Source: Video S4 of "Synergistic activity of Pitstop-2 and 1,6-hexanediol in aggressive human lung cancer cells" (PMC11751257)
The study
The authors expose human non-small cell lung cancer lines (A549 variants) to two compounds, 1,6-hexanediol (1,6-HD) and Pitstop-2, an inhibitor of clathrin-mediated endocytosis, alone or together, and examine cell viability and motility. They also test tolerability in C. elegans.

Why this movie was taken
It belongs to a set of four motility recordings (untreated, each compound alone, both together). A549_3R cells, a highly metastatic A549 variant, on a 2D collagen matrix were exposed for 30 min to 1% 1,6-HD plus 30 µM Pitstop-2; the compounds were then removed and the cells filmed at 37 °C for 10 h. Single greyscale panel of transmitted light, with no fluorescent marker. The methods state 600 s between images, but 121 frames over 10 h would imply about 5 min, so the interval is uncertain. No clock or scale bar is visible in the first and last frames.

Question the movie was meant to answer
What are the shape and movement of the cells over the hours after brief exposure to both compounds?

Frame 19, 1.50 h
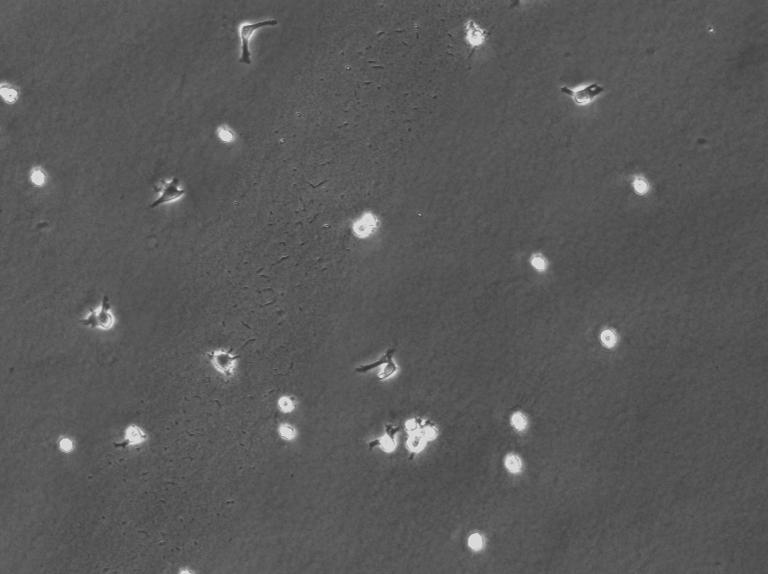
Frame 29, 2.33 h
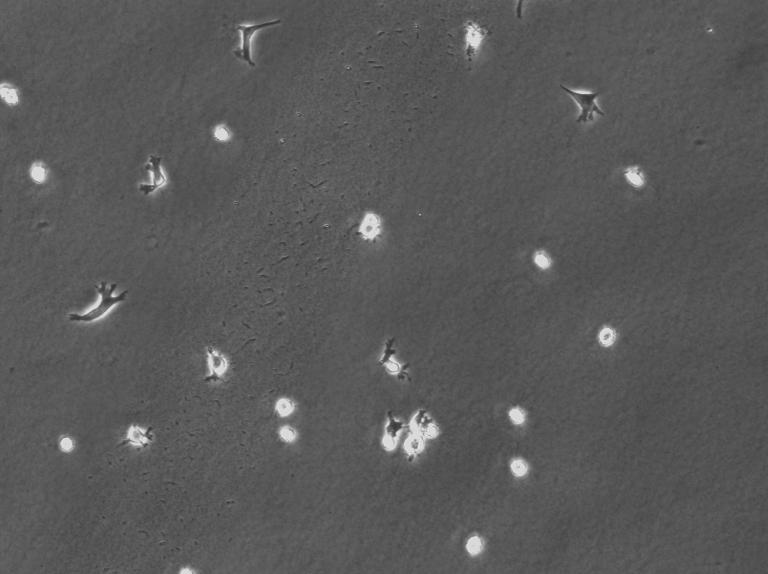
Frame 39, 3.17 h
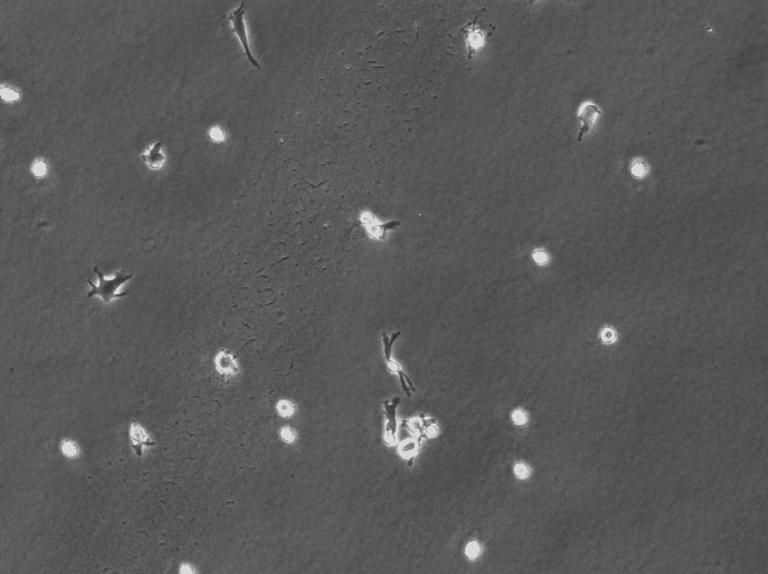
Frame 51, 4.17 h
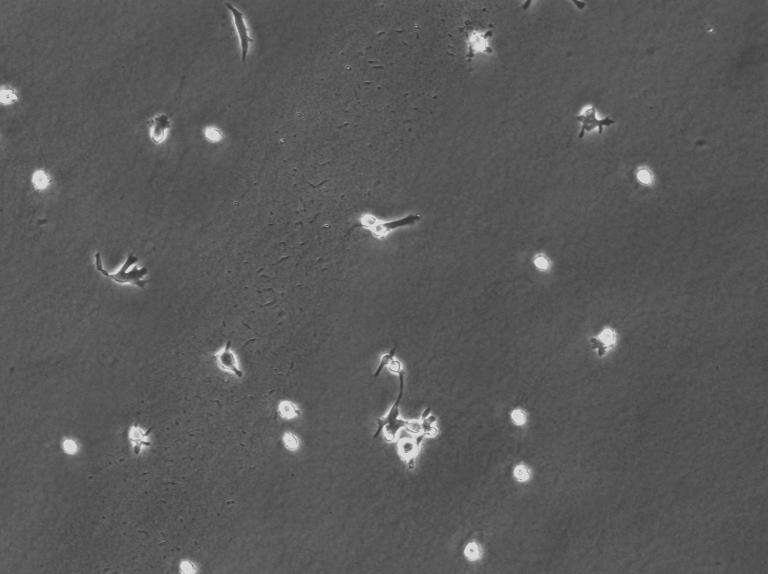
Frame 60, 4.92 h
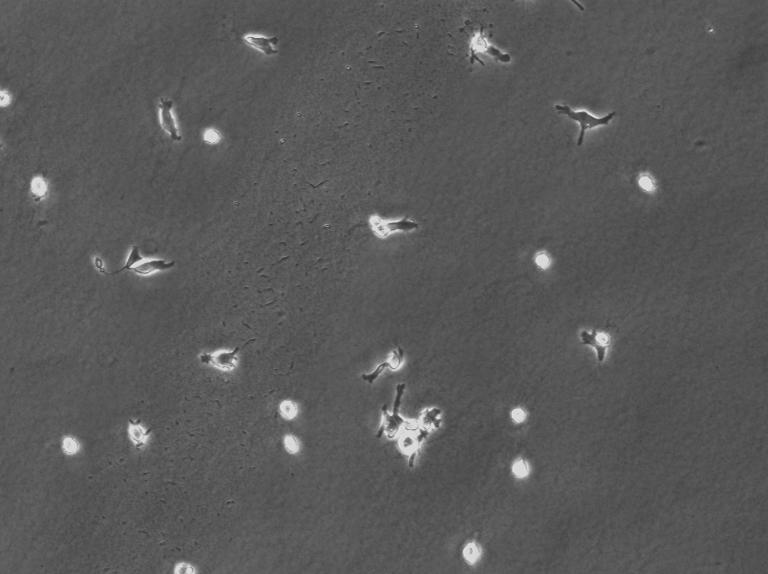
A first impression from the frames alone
Two cells become one outline with no remnant left beside it. Seen: two separate round cells touch by about 1.4 h and form a two-lobed body with one spreading process (3.1-4.9 h). They then become a bright ball behind a flat plate (5.1-6.0 h). At 6.5-6.75 h there is one body with granular or vesicle-like material along one side, and by 7.1 h a clean three-armed cell. No second cell is seen leaving and no corpse stays beside it. At 10.0 h the survivor is a long, thick bar. Inference: fusion, entosis, engulfment of a dying partner, or stacking of two cells would all fit. The brief granular phase slightly favours breakdown of one partner. A cell whose partner failed to recover may have cleared it, although the compounds might be expected to impair uptake.

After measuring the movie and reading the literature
Two touching cancer cells become one visible outline
In one pair of lung cancer cells filmed after a brief drug exposure, two separate round cells met and over about five hours became a single outline with no partner or corpse seen beside it, but the unlabelled movie cannot tell fusion or engulfment from one cell hiding against the other.

The mechanism here is untested: there is no nuclear, membrane or death label, and the one proxy that could be run, spread area, did not show a double-sized cell. What is seen is one pair in one movie.

In the movie inferred to show A549_3R cells recovering from 1,6-hexanediol plus Pitstop-2, two round cells near the centre start clearly apart, touch at about 1.2-1.4 h and stay two-lobed for hours while one process spreads. Between about 5 and 5.8 h the lobes become one bright ball behind a flat plate; at about 6.3-6.5 h the ball flattens, and by 7.1 h there is one dark three-armed cell. No cell is seen leaving and no corpse remains. Drift is below 2 px and frame differences show no splice.

The first reader's slight preference for breakdown of a partner is weakened. Part of the granular material looks like debris the cell met at about frame 50 and carried. A single half-spread cell also shows the ball-plus-plate form. The ball flattened in about 10 minutes, with no cup or vacuole resolved.

The survivor's median area was 0.94 of the median of five spread single cells. Against that, its inscribed radius and summed brightness exceeded those of all five, which would suit a body holding both cells, although halo contrast is not mass. In the last four frames it becomes a dumbbell with lines at the neck, possibly two bodies separating, the first reader's own refuting condition. The recording then stops.

Of nine contact groups I chose across four movies, this pair was the only clear case; two were ambiguous and six stayed lobed or separated. Rings cannot be used to count cells, since a clump cell goes from one ring to three lobes and back. The sample is selective, so no treatment effect is claimed.

I favour a hidden, overlapping partner, at only about 40%. Against it are the single outline for about 3.3 h, the clean triangle at frames 85-88, and overlapping untreated cells that stayed visibly distinct. Fusion (25%) and internalisation (20%) remain open. The source paper's text, Fig. 2 and supplement report migration and shape only. The nearest papers opened are entosis in adherent bronchial cells (PMC5505699) and drug-induced giant A549 cells (PMC6199859). Only the drug setting would be new. It is a lead for a two-colour, nuclear-labelled repeat, not a finding.

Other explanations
Cell-cell fusion (about 25%). For: gradual loss of the boundary over frames 60-70, one body afterwards, no corpse, inscribed radius and brightness highest of the spread cells compared. Against: area not enlarged (0.94); late dumbbell; no nuclei can be counted.
Engulfment or entosis (about 20%). For: one outline, left-margin granules, unremarkable area. Against: no cup, vacuole or lasting internal ball resolved; the ball flattened in about 10 min (frames 77-79), faster than expected for digestion (established knowledge plus inference); ball-plus-plate is also seen in a single half-spread cell (near (34,200), frame 86).
Sister cells reuniting after an earlier division, or partner death with debris lost (about 10%). No division or blebbing corpse seen; history before frame 1 unknown.
Artefact or partner missed leaving (about 5%). Drift, frame differences and dense viewing argue against it; after frame 86 not every frame was viewed.

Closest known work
Nearest opened: PMC5505699 (passages), entosis in adherent 16HBE bronchial and MCF7 cells; internalised cells mostly die. Same: one adherent cell disappears into another in time-lapse. Differs: driven by mitosis or Cdc42 loss and shown with labels and markers; here no vacuole, marker or mitosis.
PMC6199859 (passages opened): staurosporine-induced giant polynucleated A549 cells. Same parent line and drug stress; differs: the survivor here is not enlarged, and the passages read describe no merging.
Search abstracts only, not opened: PMC3916343 (lung cancer-stromal cell hybrids); PMC11269155 and PMC8435787 (reviews naming cell fusion as a route to giant cells); PMC10190626 and PMC3409234 (entosis, neighbour engulfment); PMC10354767 (Pitstop-2 and Ran/Rac1).
Left as new: only the setting, one apparent merger after 1,6-HD plus Pitstop-2; no paper on that was found in searches 29, 30 and 34.

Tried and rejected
Granules as proof of partner breakdown: one of two granular spots looks like picked-up debris. Doubled area as proof of fusion: not found, 0.94. A first tracking script gave no output and was rerun. Counting rings or lobes as cells: rejected, because a cell in the neighbouring clump goes from one ring (frame 71) to three lobes (81) and back (91). Doublet-to-ring in Additional file3 as a repeat: one ring by frame 52, bright area 449, 397, 387 px, but the septum fades and returns at frames 36-44 and the halves were never seen apart. A second doublet there was also ambiguous. Sister-cell reunion caused by Pitstop-2: no supporting paper found. Not run: exhaustive contact count in all four movies, nuclear count, mass.

